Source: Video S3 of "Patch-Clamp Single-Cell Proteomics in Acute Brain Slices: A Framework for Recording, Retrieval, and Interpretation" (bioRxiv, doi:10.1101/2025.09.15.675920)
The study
The authors patch single layer 2/3 pyramidal neurons in acute 300 µm coronal slices of rat medial prefrontal cortex (Wistar, 75 days old), pull the cell body out with the recording pipette, and measure its proteins by mass spectrometry. They ask how the way a soma is retrieved relates to the recordings and to the proteins recovered.

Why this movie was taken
It is one of several films documenting individual retrievals, here neuron #6. It is live differential interference contrast (DIC) imaging, unstained, with no fluorescent marker or drug treatment described. The glass micropipette is used both to record and to withdraw the cell, with light suction (-50 to -140 mmHg) applied during withdrawal towards the slice surface. Single panel: a camera live-preview window with black side borders. Playback is about 7 times real time; no elapsed-time clock or scale bar is visible in the frames supplied.

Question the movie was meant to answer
What happens to the patched cell body, its shape and its position relative to the pipette, while it is being withdrawn from the slice?

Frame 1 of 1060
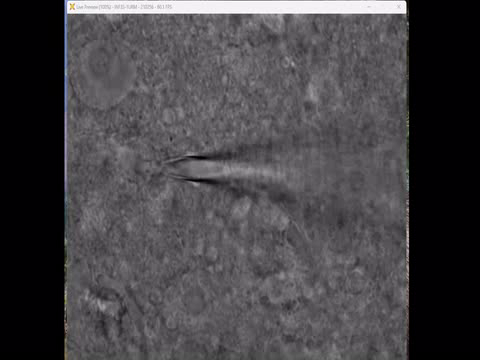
The patched cell is a layer 2/3 pyramidal neuron, embedded in neuropil of rat prefrontal cortex. Its soma houses the nucleus and most of the protein-making machinery, while an apical dendrite, basal dendrites and an axon anchor it among other neurites, glia and capillaries. During recording, its membrane is normally sealed to the glass rim; in whole-cell mode, the patch under the tip is ruptured and the cytoplasm becomes continuous with the pipette solution. Withdrawal under light suction will test which gives way first: the seal, the processes holding the soma in place, or the membrane itself. That matters because whatever tears off or leaks is lost from the protein sample.

At the start, the neuron appears still to be in the tissue, below the plane in view. The glass walls are sharp a little behind the front end of the pipette, whose mouth is blurred, so focus sits above the contact. A faint, low-contrast patch ahead of the glass may be the upper part of the soma, but neither its full shape nor the seal can be judged here. No soma-sized body is evident inside the tip. Not far away, a large, pale, rounded cell with a conspicuous nucleus looks swollen, as neurons injured by slicing often do; it is a bystander, and the surrounding neuropil looks largely intact.

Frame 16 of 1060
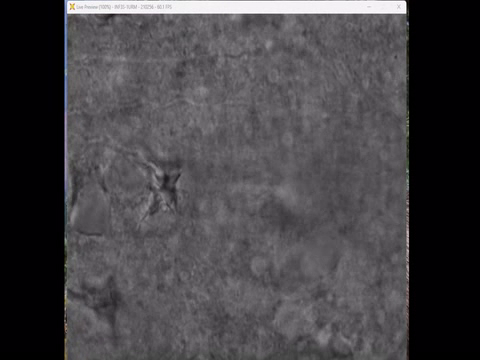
The patched neuron shows no response to the pipette: for most of this interval the tip, the faint patch ahead of it and the neighbouring neuropil hold still. The abrupt change afterwards is a focus sweep downward, since cells across the whole field are replaced together. On the way the pipette mouth becomes sharp, with a smooth, pale area just ahead of it that is probably the soma; the view then drops beneath the glass, so the loss of tip and shaft does not mean that the soma has been pulled out.

Below the mouth's position, a faint rounded body with an inner ring is now visible, probably the lower part of the patched soma and its nucleus, though a bystander at that depth could look similar. Beside it lies a contracted, angular profile with sharp edges. It could be a shrunken neuron damaged by slicing, or a deformed vessel or tissue fold; nothing links it to the patched cell. Further away, a smooth, triangular body is probably another pyramidal soma. The state of the seal cannot be read from these views.

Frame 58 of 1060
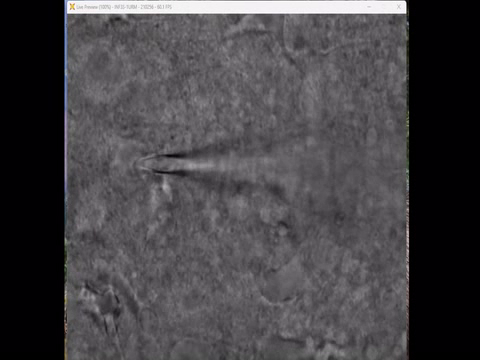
The patched neuron's soma comes into view where the pipette touches it, and it shows no sign of being drawn out. As focus rises back from below, a broad, pale, rounded body lies under and around the mouth, much wider than the glass opening, and the tip then rests against its smooth surface. This supports the earlier reading that the pipette's disappearance was a refocus. Tip, soma and neighbouring neuropil hold still for most of the interval, so any suction or tension is not visibly deforming the cell or dragging its surroundings.

By the end, the angular profile beside the tip blurs and other somata gain outlines while the glass is cut slightly further back. A focus change alone would produce that with a tilted pipette, so it gives no evidence of a lift. A faint curved edge just ahead of the glass may be somatic membrane, and no soma-sized body is inside the tip.

The angular profile spans several planes, so it is a substantial structure, such as a shrunken neuron or vessel.

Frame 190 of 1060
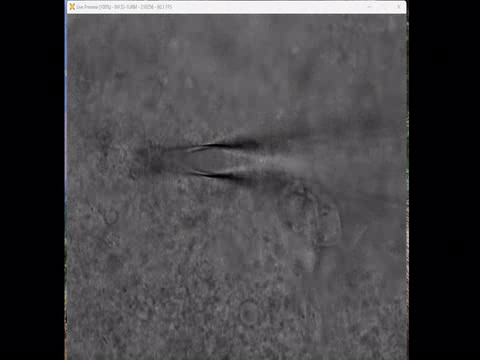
The pipette is now being lifted, and the patched neuron is probably rising with it. For the first half of the interval focus moves up along the shaft and back, and the mouth is repeatedly sharp beside the shrunken, angular cell, against the pale soma. Then that cell comes into focus with no glass next to it, and the mouth is sharp instead at the depth of the swollen bystander and its nucleus, where earlier only the shaft behind the mouth had been cut. The neighbours keep their relative positions, so the glass has risen through the tissue and this is more than refocusing.

A pale rim still lies ahead of the mouth after the lift, which suggests that the soma has stayed in contact, but its outline is incomplete. At the angular cell's depth a faint rounded profile remains visible, so whether the whole soma has left that level cannot be judged. The last view climbs to smooth tissue close to the slice surface, where the wider shaft is sharp and the tip is only a dark blur below.

The angular profile stays in place as the pipette leaves and shows pointed corners and thin processes, which favours a shrunken neuron over a vessel and suggests it was not attached to the patched cell. Two rounded profiles beside the shaft are probably superficial bystander cells.

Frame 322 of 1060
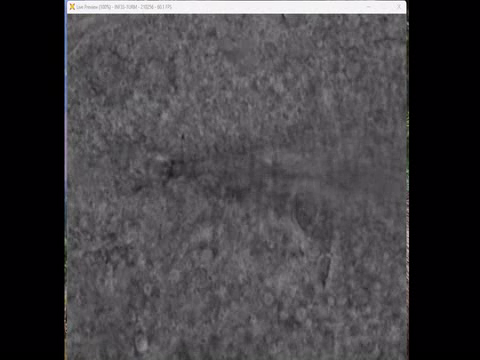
The patched neuron's soma is being carried upward under the pipette in small steps, and this is good evidence that it is attached. Just beneath the mouth, a compact, rounded body with a dark edge facing the shaft is seen again and again. Early on it lies in a plane where the glass itself had been cut before; later it occupies the level at which the mouth had been sharp earlier in this interval, while the mouth has moved to a still shallower level, beside two oval neighbours. Cell and glass have therefore climbed together past bystanders that keep their places, which a cell lying unattached below the tip would not do.

The body also shifts slightly back along the pipette axis. It stays rounded, with no neck or bleb, and the narrower mouth appears to hold it by its membrane from outside, as no soma is visible in the lumen. At the end it is blurred again just below the focal plane.

A thin oblique strand runs beside the body on the side away from the shaft. It could be a basal dendrite or a neurite of another cell. Surrounding neuropil shows no obvious dragging, so any attached dendrites are yielding or already severed without visibly deforming the tissue.

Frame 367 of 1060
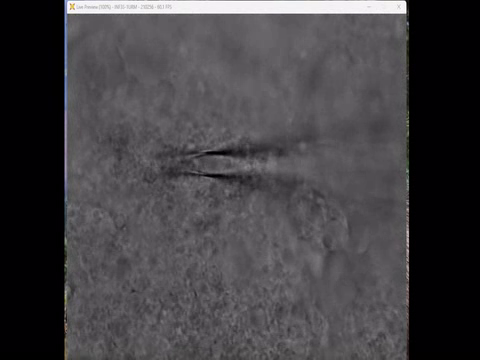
The patched neuron is pausing after its lift: for most of this interval the sharply focused tip keeps its depth beside the two oval neighbours, well above the shrunken, angular cell, and neither the tissue ahead of it nor the neighbouring cells are pulled or dimpled. The soma is probably just beneath the mouth and out of focus, since no soma-sized outline is visible in this plane. If its processes are under load, they are holding without visible strain.

The final view jumps to a shallower plane, where much of the tissue is smooth and swollen, vesicle-like profiles probably mark slicing damage. Between the glass walls lies a pale, elongated, round-fronted area with granular material behind it. This could be soma or nucleus drawn into the lumen by suction. It is more likely to be the tilted glass cone cut by the focal plane, since it appears only as focus climbs and nothing was seen entering the tip, so aspiration remains unproven.

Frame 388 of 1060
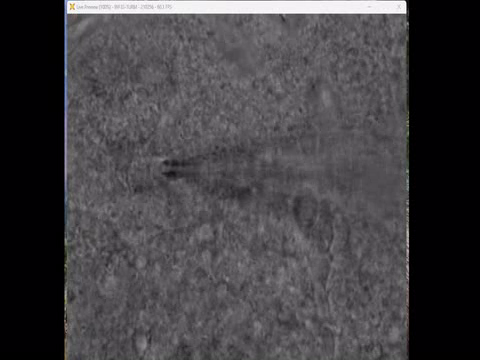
The patched soma hangs beneath the pipette mouth and is not being moved in this interval. As the view moves down and back up, the rounded, soma-sized body appears at the mouth's position on both passes, just below the plane where the tip is sharp, with a crescent-shaped edge on the return. Still deeper, at the level of the shrunken, angular neuron where the tip had once been sharp, there is no glass, which confirms that the pipette has been lifted; the tip comes back into focus at the same shallow level, beside the same oval neighbours, as before the sweep.

The soma seems to be held by its membrane at the rim: the mouth is narrower than the body, and no soma is visible in the lumen. The pale area between the glass walls in the last note was therefore probably the glass cone in cross-section.

The thin oblique strand again lies beside the body, on the side away from the shaft, and may be one of its dendrites. No drawn-out process is resolved, so whether the others have stretched or torn is unknown.

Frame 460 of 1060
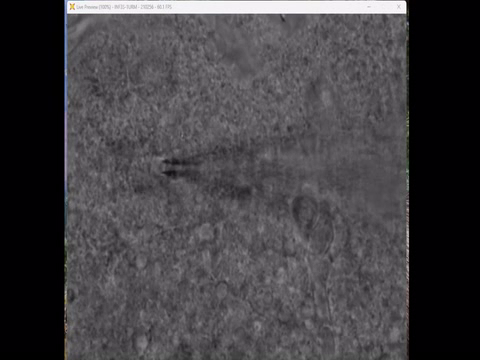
The patched neuron shows no visible movement, so this looks like a pause in the withdrawal. The pipette tip keeps its place in the neuropil, and the slight sharpening of the tip and nearby cells together is a small focus change. No tissue streams into the mouth or puckers around it. That would fit a mouth plugged by sealed membrane, but also suction too weak to move neuropil, so it does not prove the soma is still attached. The rounded body suspected just below is not resolved in this plane, and the lumen holds no recognisable soma.

If the cell is still held, a pause would give its dendrites and membrane time to creep and relax under tension, which generally favours stretching over abrupt tearing; no strain is visible here.

Beside the shaft, two abutting oval profiles sharpen above long, paired edges. They are probably bystander cells along a capillary, or a soma with its dendrite, and the glass does not displace them.

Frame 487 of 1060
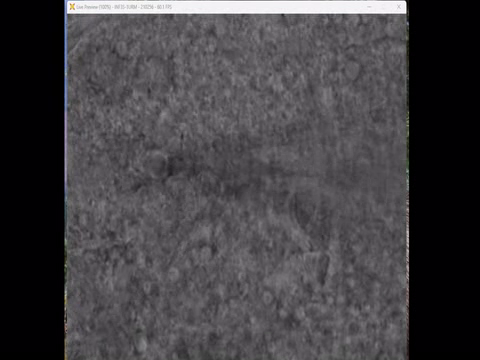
The patched soma is still hanging under the pipette mouth, with no withdrawal visible in this interval. The focus travels up to a nearly featureless plane at or near the slice surface, then back down. On return the tip reappears essentially where it was, still inside the neuropil. Just below that plane, the rounded body with its distinct rim and dark edge again sits at the mouth's position. It has kept that relation to the glass through the earlier lift, so it is very unlikely to be a bystander.

The pale, round-fronted area between the glass walls slides back along the shaft as focus rises and forward as it falls. That supports reading it as the tilted cone in section, and the wider shaft looks clear in the shallowest views, so there is still no evidence of a soma inside the lumen.

The body looks compact, without an obvious drawn-out neck, suggesting that any membrane stretching is modest. The thin oblique strand beside it may be a dendrite, but its connection to the soma is not resolved, and the neighbouring oval profiles are not dragged.

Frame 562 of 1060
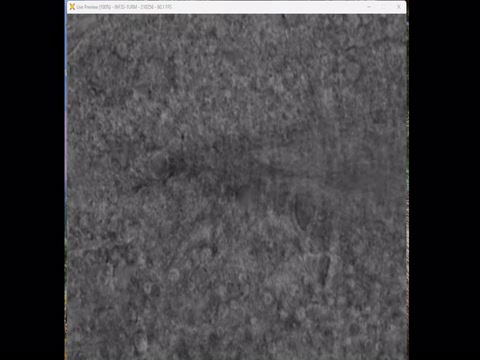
The patched soma is holding still and keeping its shape, so withdrawal is paused. The rounded body at the mouth's position stays in place, with the dark edge on its shaft side persisting. Its outline softens slightly, but nearby cells also change a little in sharpness, so this is a small focus shift and not a change in the cell.

The body does not visibly shrink, bleb, lengthen or form a neck. Its membrane and cytoskeleton are withstanding whatever suction is applied, and its contents are not draining into the pipette fast enough to deflate it during this pause. That fits a cell held at the rim, although stillness alone cannot show whether the seal is tight or leaky.

The surrounding neuropil does not creep or recoil, and the oval profiles beside the shaft and the oblique strand next to the soma stay put. There is therefore no visible sign of dendrites tightening or snapping, though slow relaxation in processes too fine to resolve remains possible.

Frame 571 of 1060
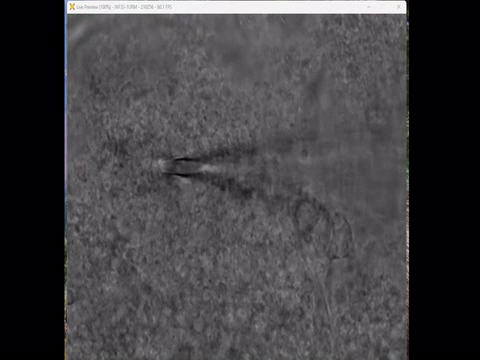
The patched soma is probably still suspended just beneath the mouth. The rounded body holds its position and compact outline, then gives way to the sharp pipette tip at the same place as the whole field shifts to a shallower plane. The tip comes into focus with the same two oval neighbours and long paired edges as before, so the glass has probably not risen since then. This is a check on the tip during a pause, not a step of withdrawal.

In the upper plane, a grey zone appears between the glass walls, with a bright patch behind it and a pale cap at the mouth. Some membrane or cytoplasm could have been drawn into the tip, but the zone appears as focus climbs, so the glass cone in section explains it as well. No whole soma is inside the lumen. The neuropil is not puckered or dragged, so any tension on the dendrites remains too small or too local to see.

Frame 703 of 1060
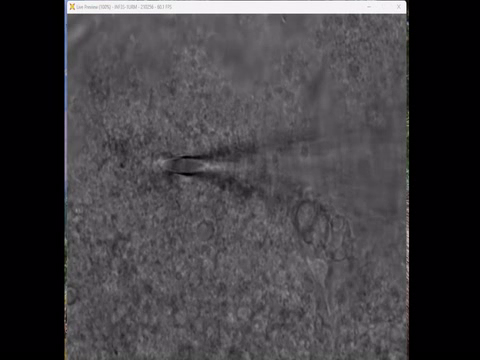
The patched soma is probably still held beneath the mouth, and nothing visible here shows it being pulled further. The glass keeps its position relative to the tissue, while the plane drifts slowly upward: the sharpest stretch of the pipette walls shifts slightly back from the mouth as a small round profile and a tapered, soma-like profile in the neuropil gain outlines. Because bystanders and glass change together, this is mainly refocusing or slight slice drift.

The grey zone in the tip lengthens into an oval with a pale cap at its front. A tongue of membrane or cytoplasm drawn in by suction could look like this, but so would the cone cut slightly higher, and no granular material is seen flowing inward. The soma itself is out of view, so its shape cannot be followed.

The oval neighbours stay put and no neuropil is pulled toward the mouth. If dendrites are under load, they are yielding without visibly moving the surrounding tissue.

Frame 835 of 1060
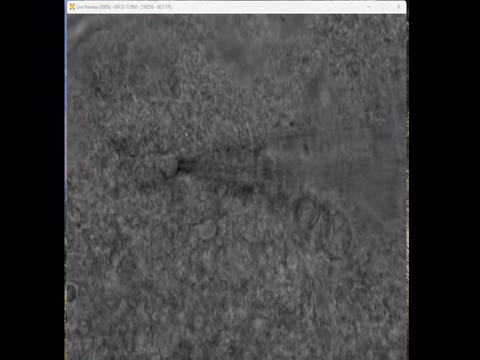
The patched soma is moving again: after a long hold, it is lifted a short way with the pipette. For the first half of the interval glass and tissue keep still, and then focus moves down and up around the mouth, which stays where it was. Near the end, a pale, rounded body with a crisp dark edge facing the shaft appears just ahead of the glass, in almost the same tissue plane where the mouth itself had been sharp shortly before. The glass has therefore risen and the soma has moved up beneath it, and its shaft-facing edge also creeps back along the pipette axis, while the bystanders only change slightly in focus.

The part in view shows no thin neck or bleb, so its membrane seems intact at this resolution, although only its upper part is cut here and its full volume cannot be judged.

The grey oval inside the tip vanishes as focus falls, which makes the glass cone in section likelier than the tongue of drawn-in membrane considered earlier.

The side of the body away from the pipette fades into neuropil, so a dendrite could still anchor it there, but none is resolved. Neighbouring cells are not dragged, which suggests that any processes yield close to the soma.

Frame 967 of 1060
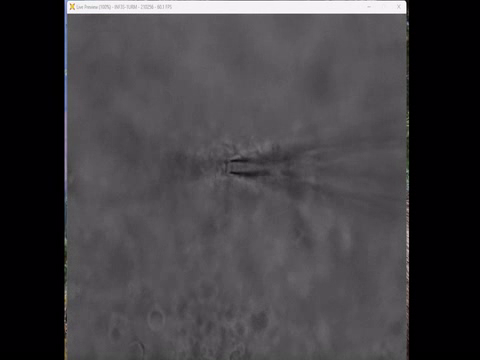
The patched neuron is losing volume at the pipette mouth while it is pulled toward the surface, most likely because suction is drawing part of the soma into the glass. The rounded body with its dark, shaft-facing edge first shifts back with the pipette and, in a slightly deeper view, is still about twice as wide as the mouth. In the next steps it shows a smooth, darker cap against the glass and a paler part ahead of it. The pale part then fades, leaving a small dark disc not much wider than the mouth, then a still smaller remnant. The paired oval neighbours stay put throughout.

Defocus does not easily explain the shrinkage: a sweep down to the shrunken, angular neuron and back again finds no soma-sized body at the mouth, only the small disc. At a deeper level, a smooth rounded patch stays behind near the soma's former path. It could be a vacated space, leftover cytoplasm or the shadow of structures above. No flow into the lumen is seen directly, so some material could also have torn off and stayed in the tissue.

The largest step comes last: the sharp tip lies much further back in a shallow, nearly featureless plane, probably close to the slice surface, with granular tissue around it. A thin banded structure at the mouth may be membrane, but no soma protrudes. Surrounding cells are not dragged, so the processes have yielded or torn locally.

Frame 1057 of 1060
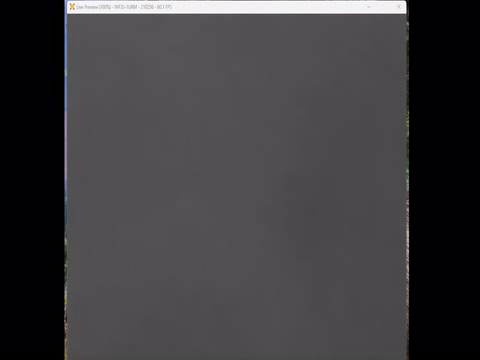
The pipette has now left the tissue and entered the bath, with no soma hanging from it but probably with cell material inside. While the glass is still near the surface, a crisp, curved boundary crosses the lumen, with smooth material toward the mouth and granular material behind. A look back down into the tissue, at the depth where the rounded soma was last clear, shows it gone, with a thin oblique strand still in place: a severed dendrite or a bystander neurite. The boundary is there again on return and once more in open bath after the glass has been moved about, so it travels with the pipette.

Earlier views through comparable parts of the shaft showed a clear lumen without this line, so the glass cone alone is an unlikely cause. Aspirated cytoplasm, nucleus or a resealed fragment would fit, given that the soma shrank at the mouth; an interface between fluids remains possible. The smooth part changes in darkness without the boundary clearly advancing, so inflow itself is not seen.

In the bath the mouth is brought into focus several times and nothing soma-sized protrudes. In the film of neuron #4, retrieved with its seal preserved, a rounded soma bulges from the mouth at this stage. Neuron #6 therefore appears to have been taken up in part, not recovered as an intact body, and no dendrite is seen trailing or snapping.

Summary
The patched layer 2/3 neuron is held by two opposing sets of contacts: its membrane's seal to the glass rim, and the dendrites, axon and matrix anchoring it in the neuropil. Withdrawal tests which yields first. Up to about frame 121 the mouth rests against a broad, pale soma beside a shrunken, angular neuron. Between about 121 and 325 the pipette is lifted in steps, and a compact, rounded soma rises beneath it, reaching levels where the glass itself had been, while bystanders stay put. A long pause follows (about 325-815) with the soma steady under the mouth. It is lifted again from about 815. Between about 873 and 951 it dwindles from roughly twice the mouth's width to a small remnant at the mouth. By 1003 the glass is in the bath with nothing protruding, and a curved boundary travels inside its lumen. Tearing of the processes was never seen. No clock is visible, so times are frame numbers.

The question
The movie answers most of this. The soma is first carried outside the mouth, rounded and without a visible neck or bleb, and it keeps its place under the rim as the pipette climbs. It then loses volume at the mouth during the last steps before the surface, and a focus sweep through the tissue finds no larger body at the mouth. Afterwards the lumen contains a boundary that earlier views of comparable shaft lacked. Together these fit partial aspiration of the soma, which is also how the film's caption describes this retrieval. In the film of neuron #4, by contrast, a rounded soma still bulges from the mouth in the bath. Inflow was not seen directly, the lumen contents could be cytoplasm, nucleus, a resealed fragment or partly a fluid interface, and some material may have stayed in the tissue. Frequent refocusing prevents continuous tracking of volume.

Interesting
First, the soma survived an early lift and a long pause, then shrank late, close to the surface. Suction may have been raised, or the membrane may have weakened once its processes gave way. The timing of shrinkage is fairly clear; the cause is a guess. Logging suction and seal resistance with the images would separate these. In Patch-seq, slow retraction under constant suction lets the membrane stretch around the nucleus, break and reseal (PMC8428855).

Second, neighbouring cells were not visibly dragged, and a thin strand beside the soma stayed in place after it left. Processes may break close to the cell body, leaving dendritic protein behind. I am moderately sure of the absence of drag, but unsure that the strand belonged to this cell. Filling the neuron with dye and imaging it before and after retrieval would show where processes break.

Third, a shrunken, angular neuron and a swollen cell lie near the patched cell, and granular tissue surrounds the tip near the surface. In Patch-seq from slices, off-target mRNA is thought to come from passing the pipette through neighbouring processes (PMC6187980); protein could be carried over likewise. I am fairly sure of injury, unsure of contamination. Glial and vascular marker proteins, and mock retrievals through the same tissue, would test it.

